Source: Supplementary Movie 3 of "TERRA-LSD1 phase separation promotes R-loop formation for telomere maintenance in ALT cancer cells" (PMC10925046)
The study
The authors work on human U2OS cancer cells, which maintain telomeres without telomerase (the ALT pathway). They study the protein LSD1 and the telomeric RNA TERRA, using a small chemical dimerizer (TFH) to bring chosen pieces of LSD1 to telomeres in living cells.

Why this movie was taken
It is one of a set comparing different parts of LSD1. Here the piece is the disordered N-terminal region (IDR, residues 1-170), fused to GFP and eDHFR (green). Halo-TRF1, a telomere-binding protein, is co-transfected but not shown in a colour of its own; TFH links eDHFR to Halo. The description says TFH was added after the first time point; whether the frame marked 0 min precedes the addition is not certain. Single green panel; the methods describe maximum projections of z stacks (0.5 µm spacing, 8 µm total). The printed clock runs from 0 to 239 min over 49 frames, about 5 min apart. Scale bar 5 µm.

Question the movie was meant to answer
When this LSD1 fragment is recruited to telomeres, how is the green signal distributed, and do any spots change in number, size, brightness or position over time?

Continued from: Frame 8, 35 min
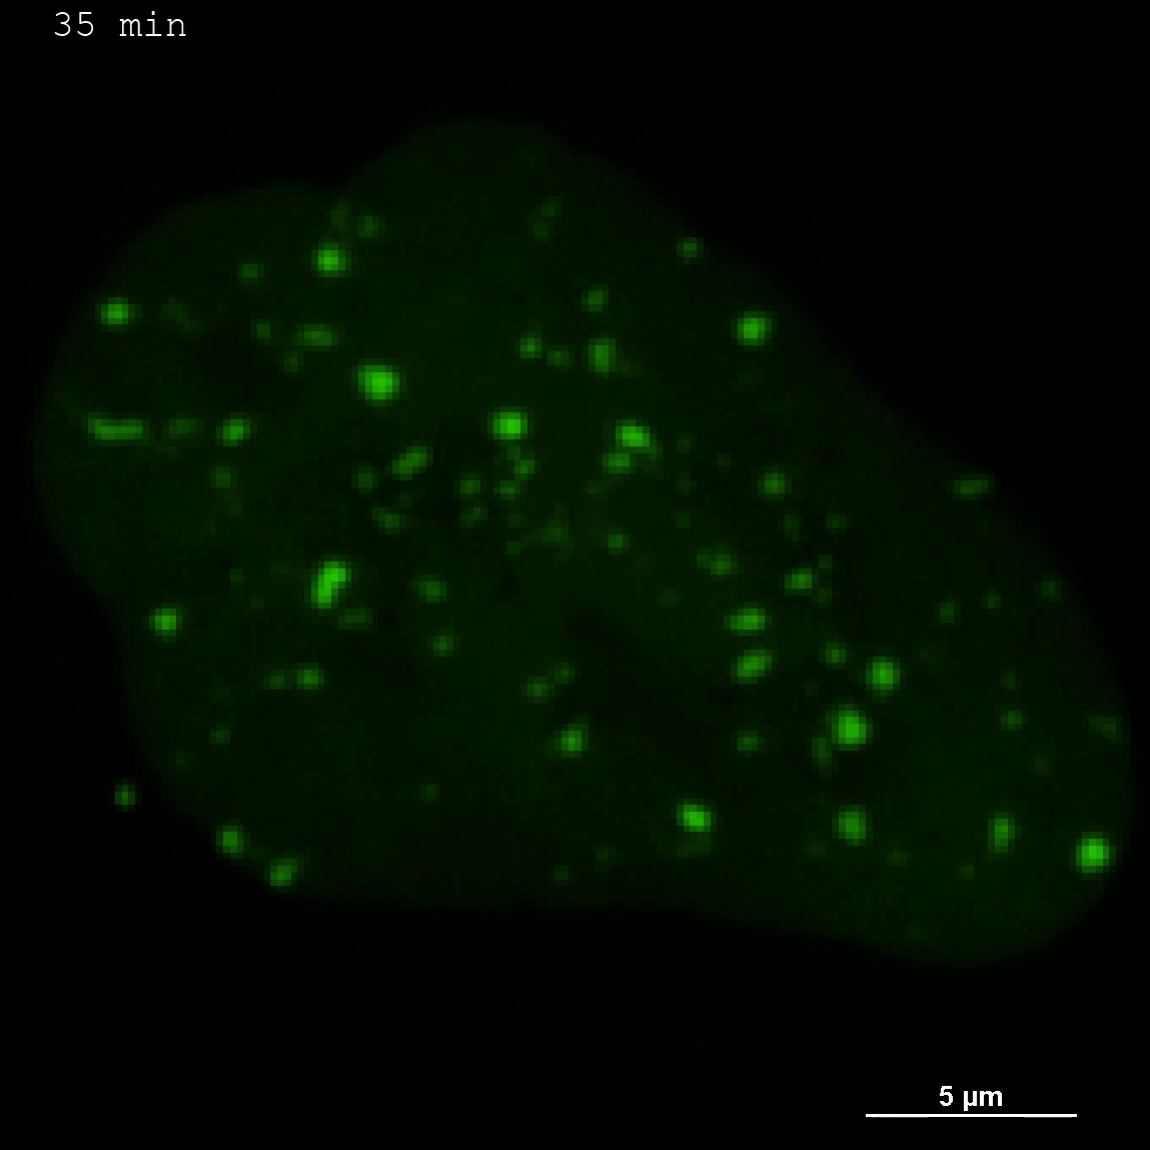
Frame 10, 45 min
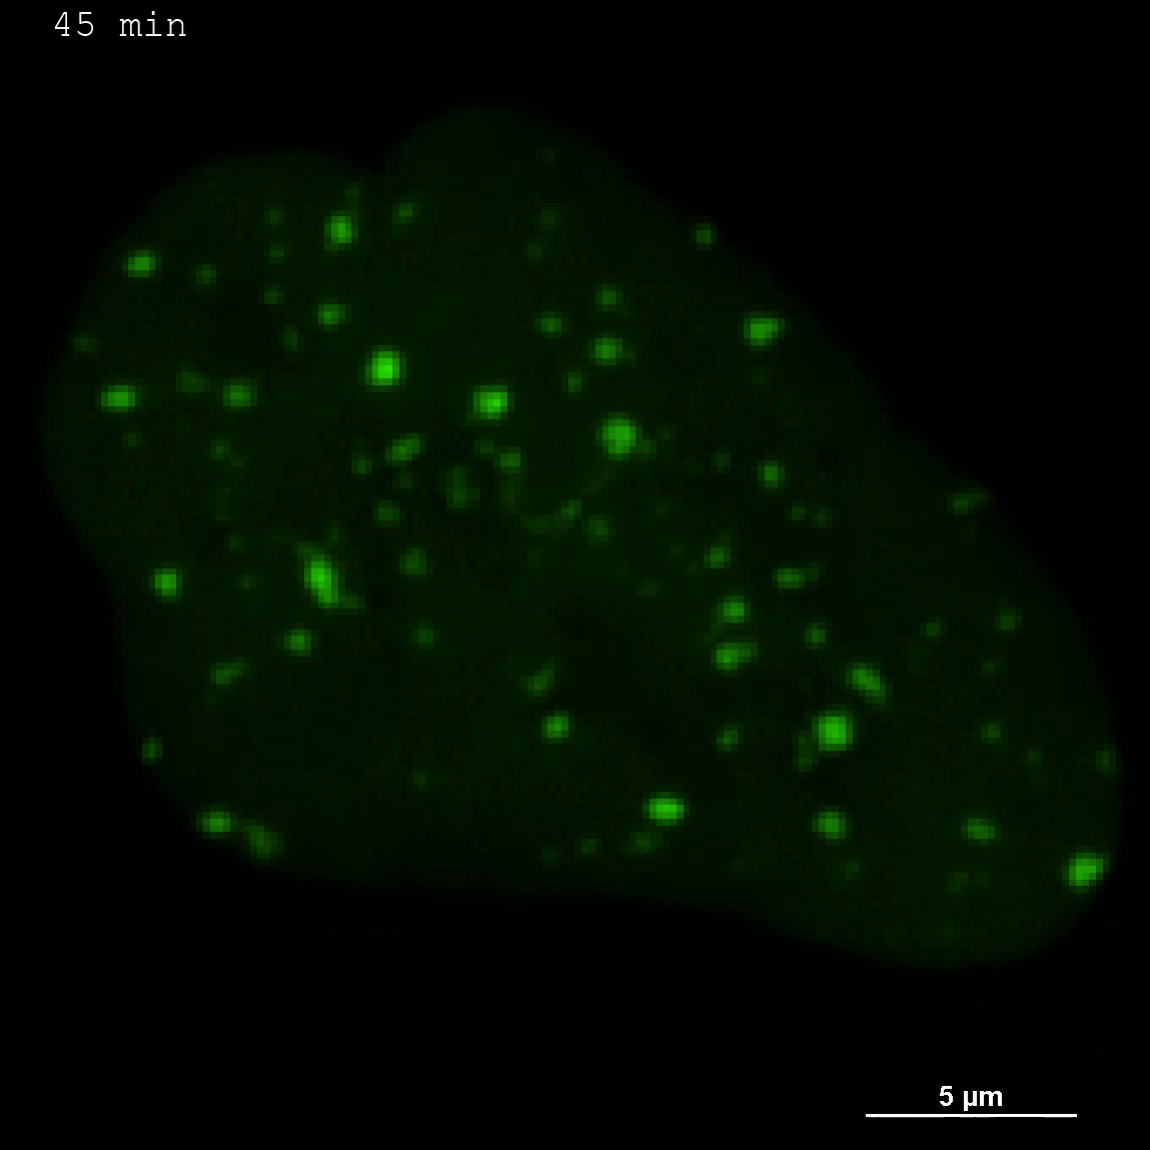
The nucleus keeps turning in the same direction, by roughly another 3°, and reshapes as it turns, so most telomere displacement is still passive. Foci in the cleft-side lobe travel up to about 1.3 µm, against about 0.4 µm at the far tip, and the cleft sharpens, probably under uneven cytoskeletal pull. The focus outside approaches the nucleus until it meets its margin in projection. It moves differently from nearby nuclear foci, so it is probably a cytoplasmic body.

Within this motion, some telomeres join while others part. A mid-nuclear pair still has two peaks at 40 min, then becomes one larger, compact focus. The short bar seen in the lobe at 35 min rounds up and stays compact, while the long bar near the margin shortens. Another pair on the cleft-side half separates steadily from about 0.8 to 1.8 µm. The LSD1 tail may therefore help some contacts last, but overlap in depth remains possible, and the telomeres show neither general clustering nor clear brightening.

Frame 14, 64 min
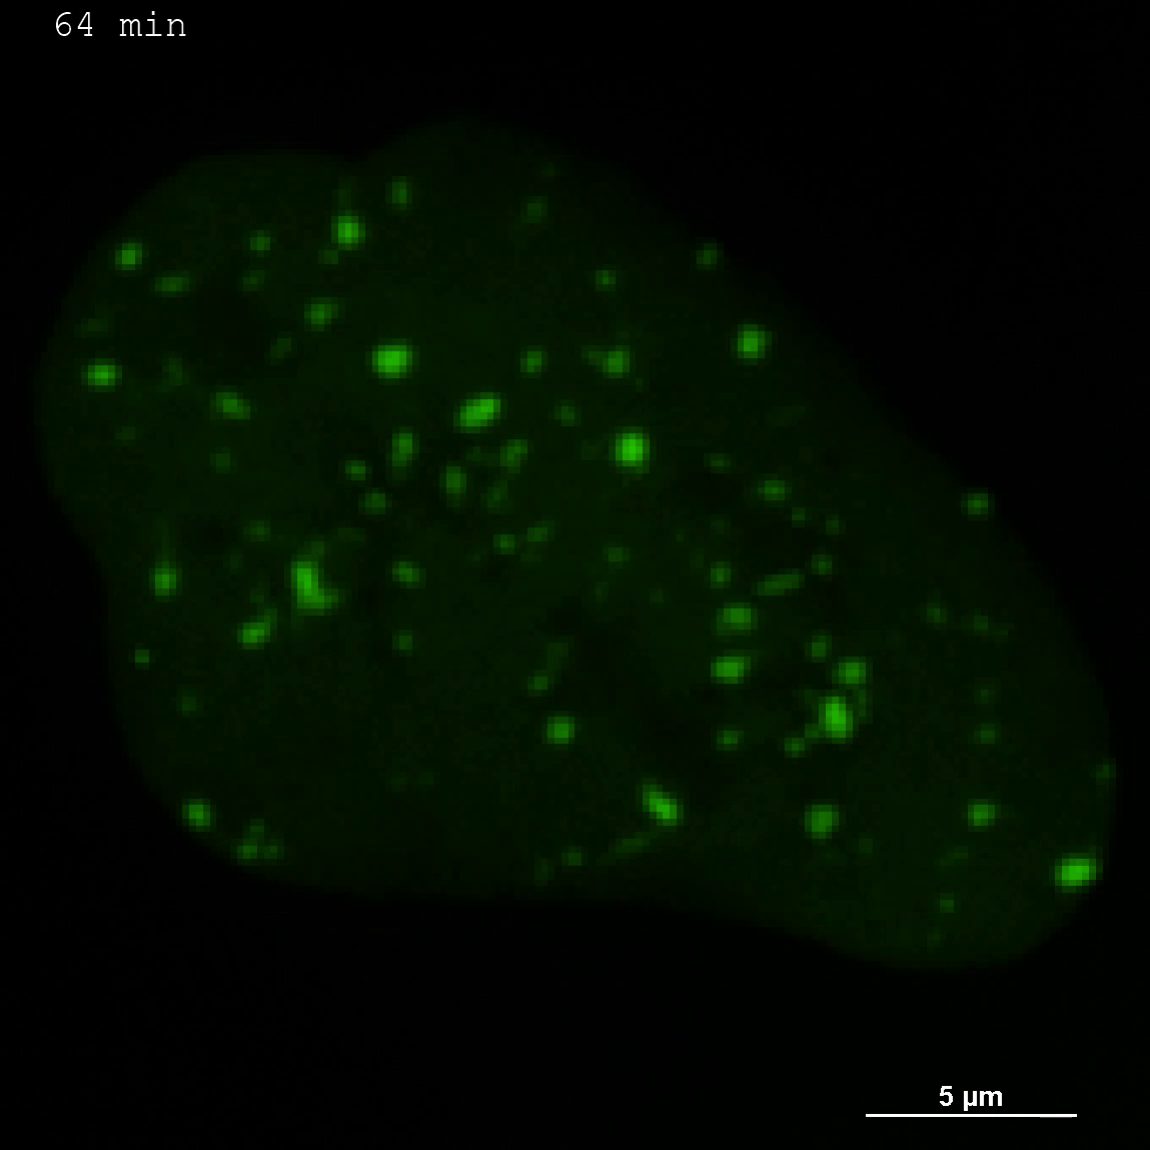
The telomeres have become more persistent in a few of their contacts, though without general gathering. In the cleft-side half, a dim focus about 1.8 µm from a brighter neighbour closes to about 0.7 µm by 50 min. From 55 min the two form one elongated body, and the larger mid-nuclear focus formed at 45 min stays compact. These joins, lasting 10–20 min, fit weak tail–tail attraction, but simple telomere proximity would look similar.

Joined bodies do not all relax into spheres. The bright elongated focus nearby remains irregular throughout and ends L-shaped, too persistently for the acquisition smear I invoked at 29 min. It is probably several touching telomeres, held apart in shape by their chromatin. Contacts also still fail: a dim focus at the lower nuclear margin resolves into about three spots.

The nucleus nearly stops turning, by roughly 1° net, and its cleft becomes shallower. Overall focus brightness is similar, so there is still no clear gain of LSD1 tail.

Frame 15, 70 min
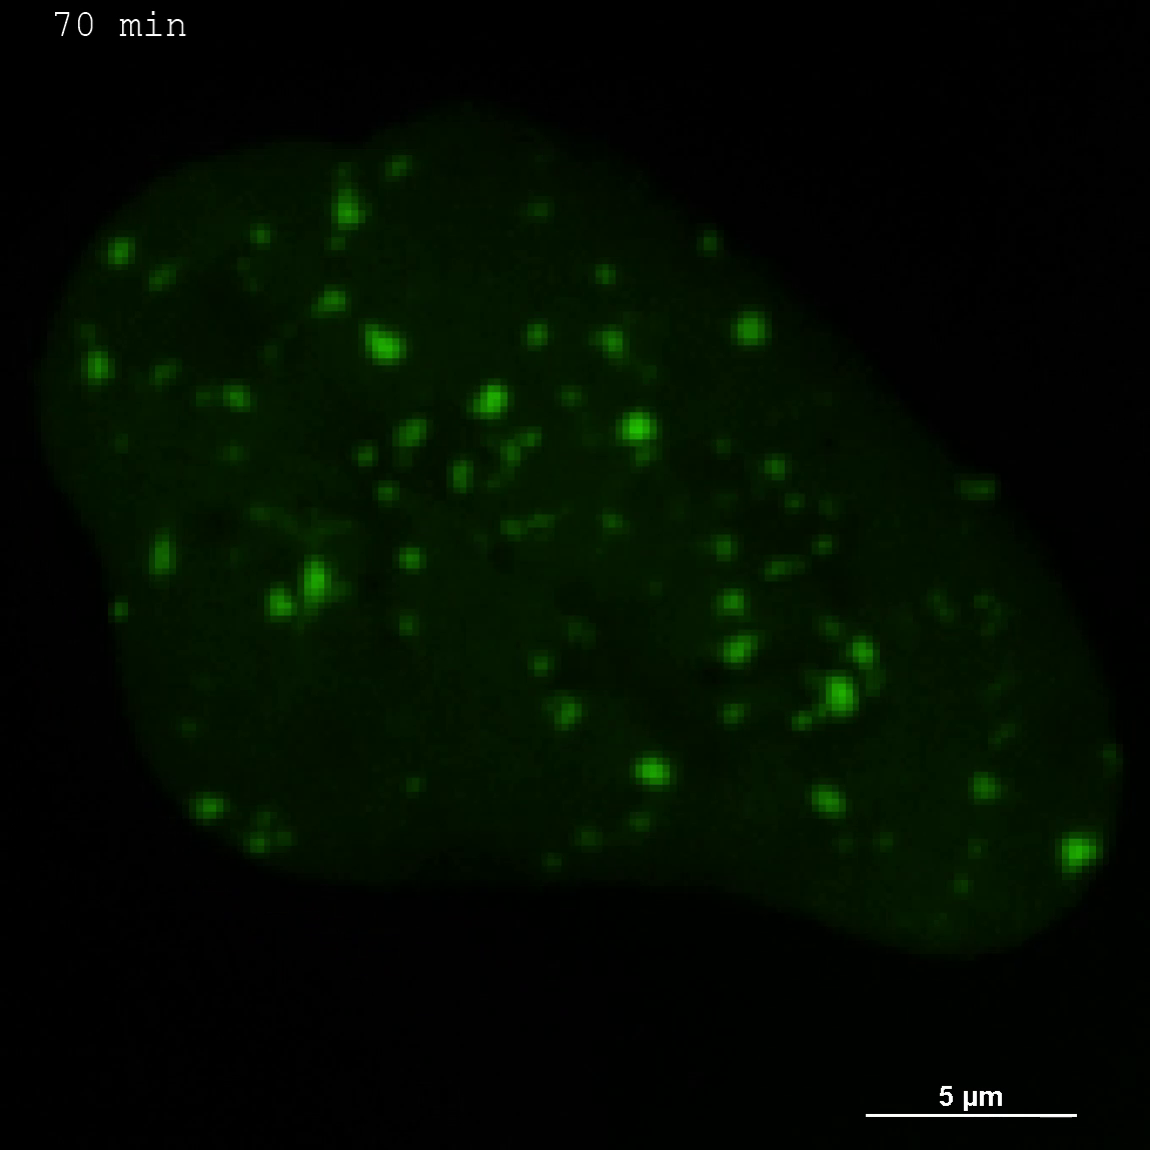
The telomeres are rearranging locally without pooling. Most foci shift together by about 0.4–0.5 µm toward the lobed margin, so this is largely the nucleus being carried along, but two bright sites move beyond that. The L-shaped body loses its foot, leaving an upright body with a dim shoulder, while its bright neighbour closes from about 1.7 to 1.0 µm but stays separate. Near the long lower edge, an elongated focus moves about 0.8 µm and becomes compact.

Internal rearrangement of touching telomeres, or their turning in depth, could explain both shape changes. The L-shape was therefore less fixed than I implied at 64 min, though one step cannot show liquid-like rounding.

Loosening continues elsewhere: a bright mid-nuclear focus gains a dim attached lobe, and the three spots at the lower margin remain distinct. If the LSD1 tails attract one another, the effect stays weak and local, and the nucleoplasmic pool is not visibly drained.

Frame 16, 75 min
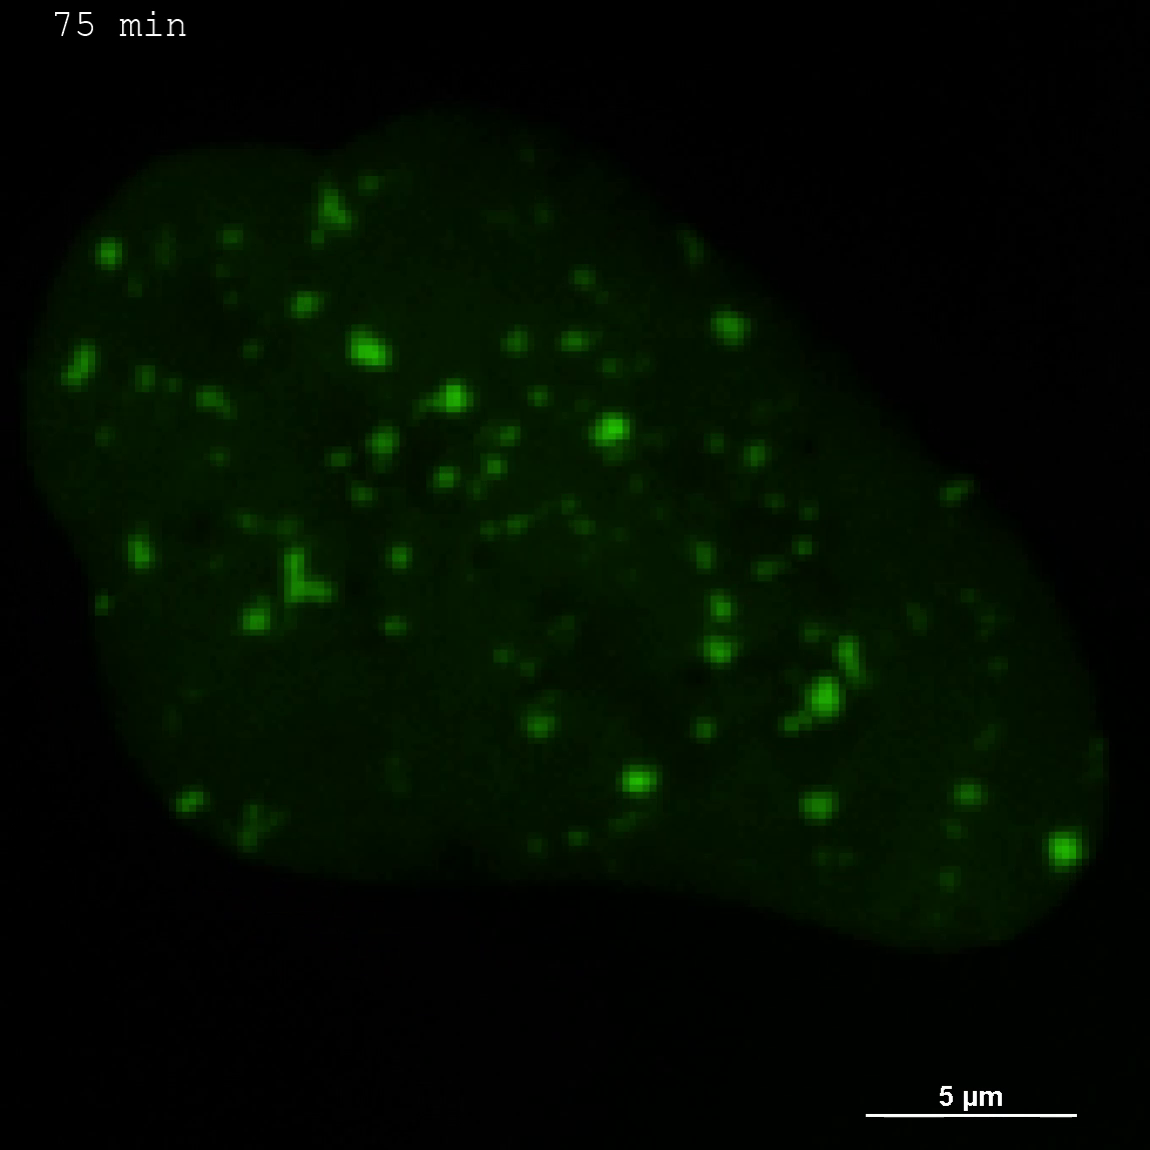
The telomeres are loosening and re-forming contacts, still without pooling into larger bodies. The L-shaped body has its foot back, so the upright form at 70 min was a passing change of arrangement or viewing angle, not a step toward rounding. This again suggests several linked telomeres that turn or shift against each other. Its bright neighbour, which had closed to about 1.0 µm, moves back to about 1.5 µm.

Elsewhere, a joined mid-nuclear pair separates to about 0.8 µm and a dim focus further down resolves into two, while the three spots at the lower margin blur into one irregular patch. A bright mid-nuclear focus moves about 0.8 µm, roughly twice the shared drift toward the lobed end, and now has a dim tail; a neighbour may be touching it. Any tail–tail attraction thus remains too weak to override chromatin motion.

The cleft sharpens again, and the body at the nuclear margin now moves with the nucleus, so it may be attached there.

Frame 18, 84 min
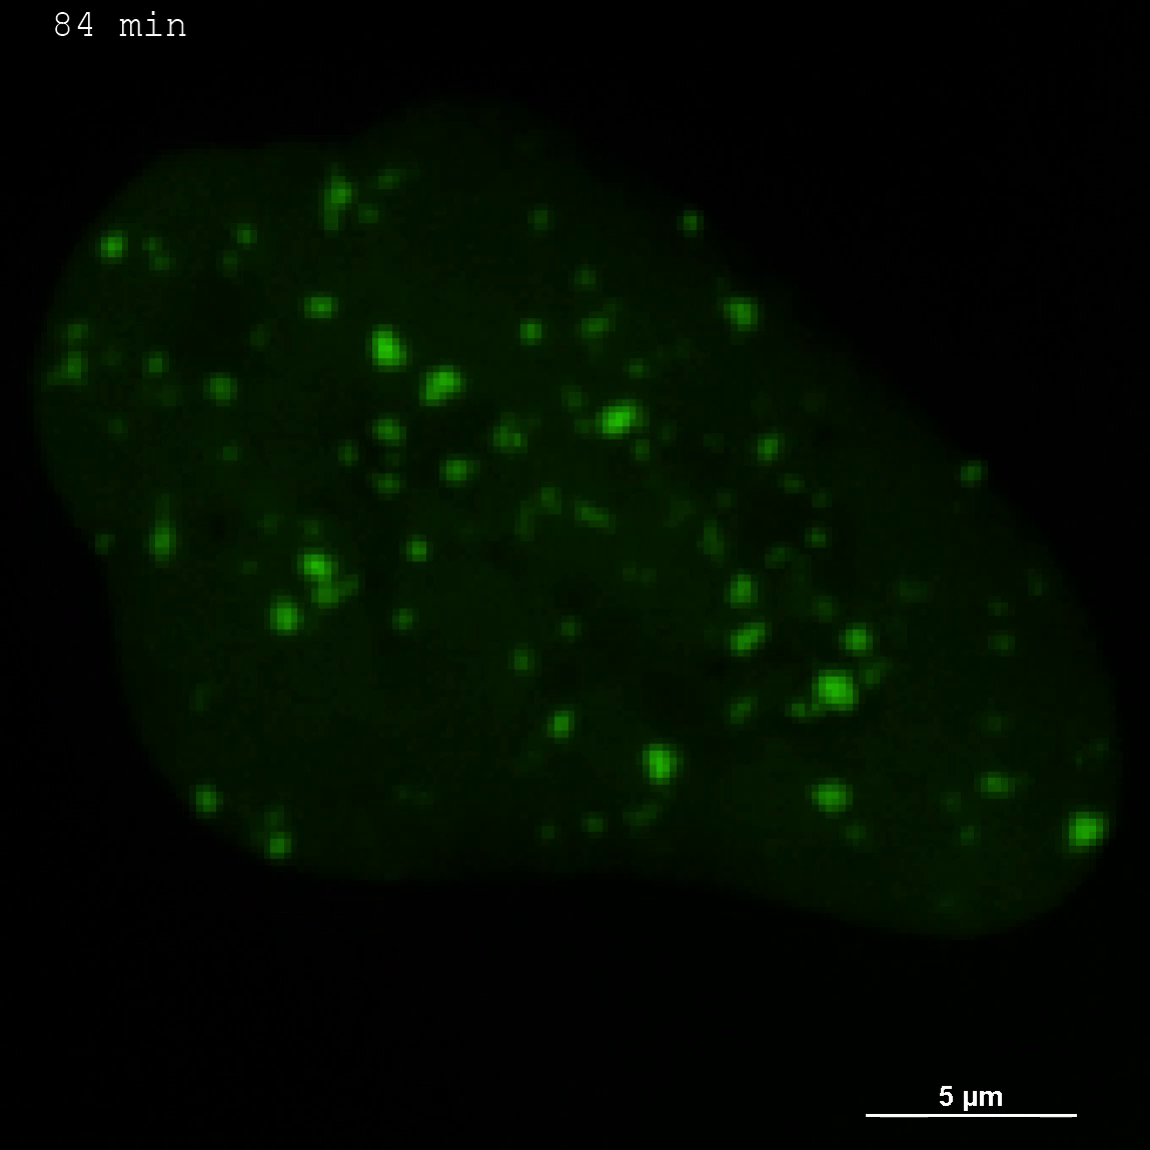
The telomeres keep trading contacts, and the linked ones rearrange as units. The L-shaped body first becomes nearly upright, with its foot almost lost, then resolves into a bright round focus with a dimmer, irregular neighbour still touching it. This strengthens the view that it is several telomeres rather than one condensate.

A bright mid-nuclear focus draws in its dim tail through a bar-shaped stage and ends compact. It also moves against the shared drift, closing on another bright focus from about 2.3 to 1.5 µm. That could be local joining, though rotation in depth would look similar. Meanwhile the elongated focus in the cleft-side lobe separates into two about 0.8 µm apart, so LSD1-tail attraction, if present, still does not hold every contact.

The whole nucleus shifts roughly 0.5 µm toward its tapered end, whose tip now moves too, and the cleft smooths. The marginal body slides about 1.4 µm along the edge, more than nearby telomeres, so it is probably not firmly attached as I suggested at 75 min.

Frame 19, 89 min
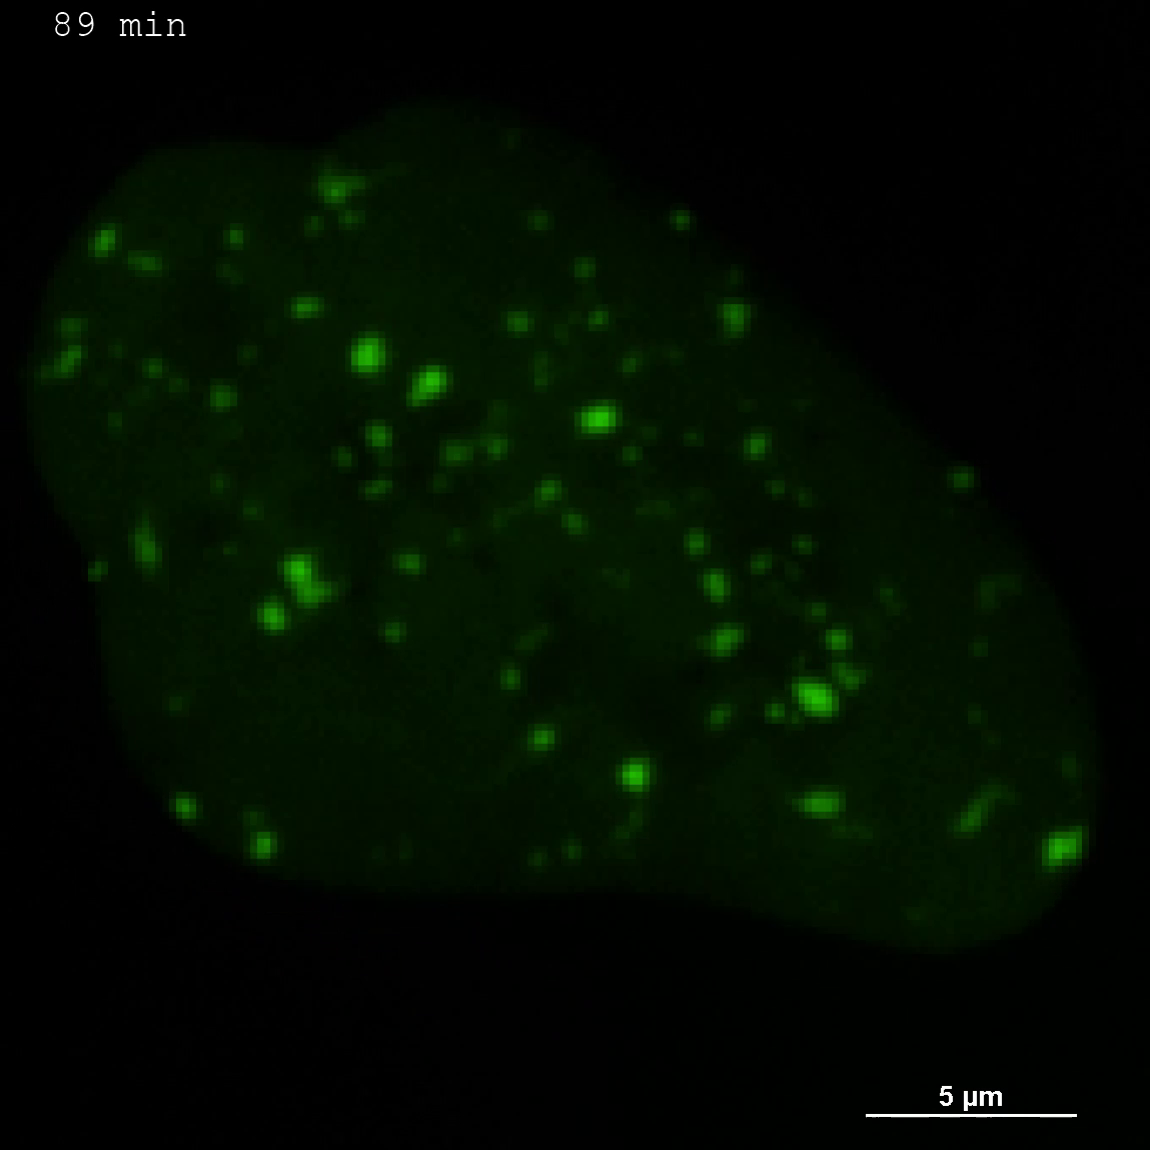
The tapered half of the nucleus is drawn slightly toward the lobed end, carrying its telomeres, while the nucleus as a whole turns by less than 1°. The focus at the tapered tip travels about 0.7 µm, but those at the opposite end only about 0.2 µm. This uneven movement means the nucleus deforms a little rather than simply rotating, and most displacement is again passive.

Within that motion, telomere contacts stay changeable. The bright round focus and its irregular neighbour draw back into an L-shaped body, which supports several linked telomeres rearranging rather than one drop rounding up. The two bright foci that had closed to about 1.5 µm come no nearer, so the approach I noted at 84 min was probably not the start of joining. Near the tip, a compact focus gives way to an oblique streak about 1.5 µm long. It may have met a dim neighbour, or a moving telomere may have smeared during the z stack.

Overall brightness and the nucleoplasmic pool look similar, so neither added LSD1-tail recruitment nor general clustering is evident.

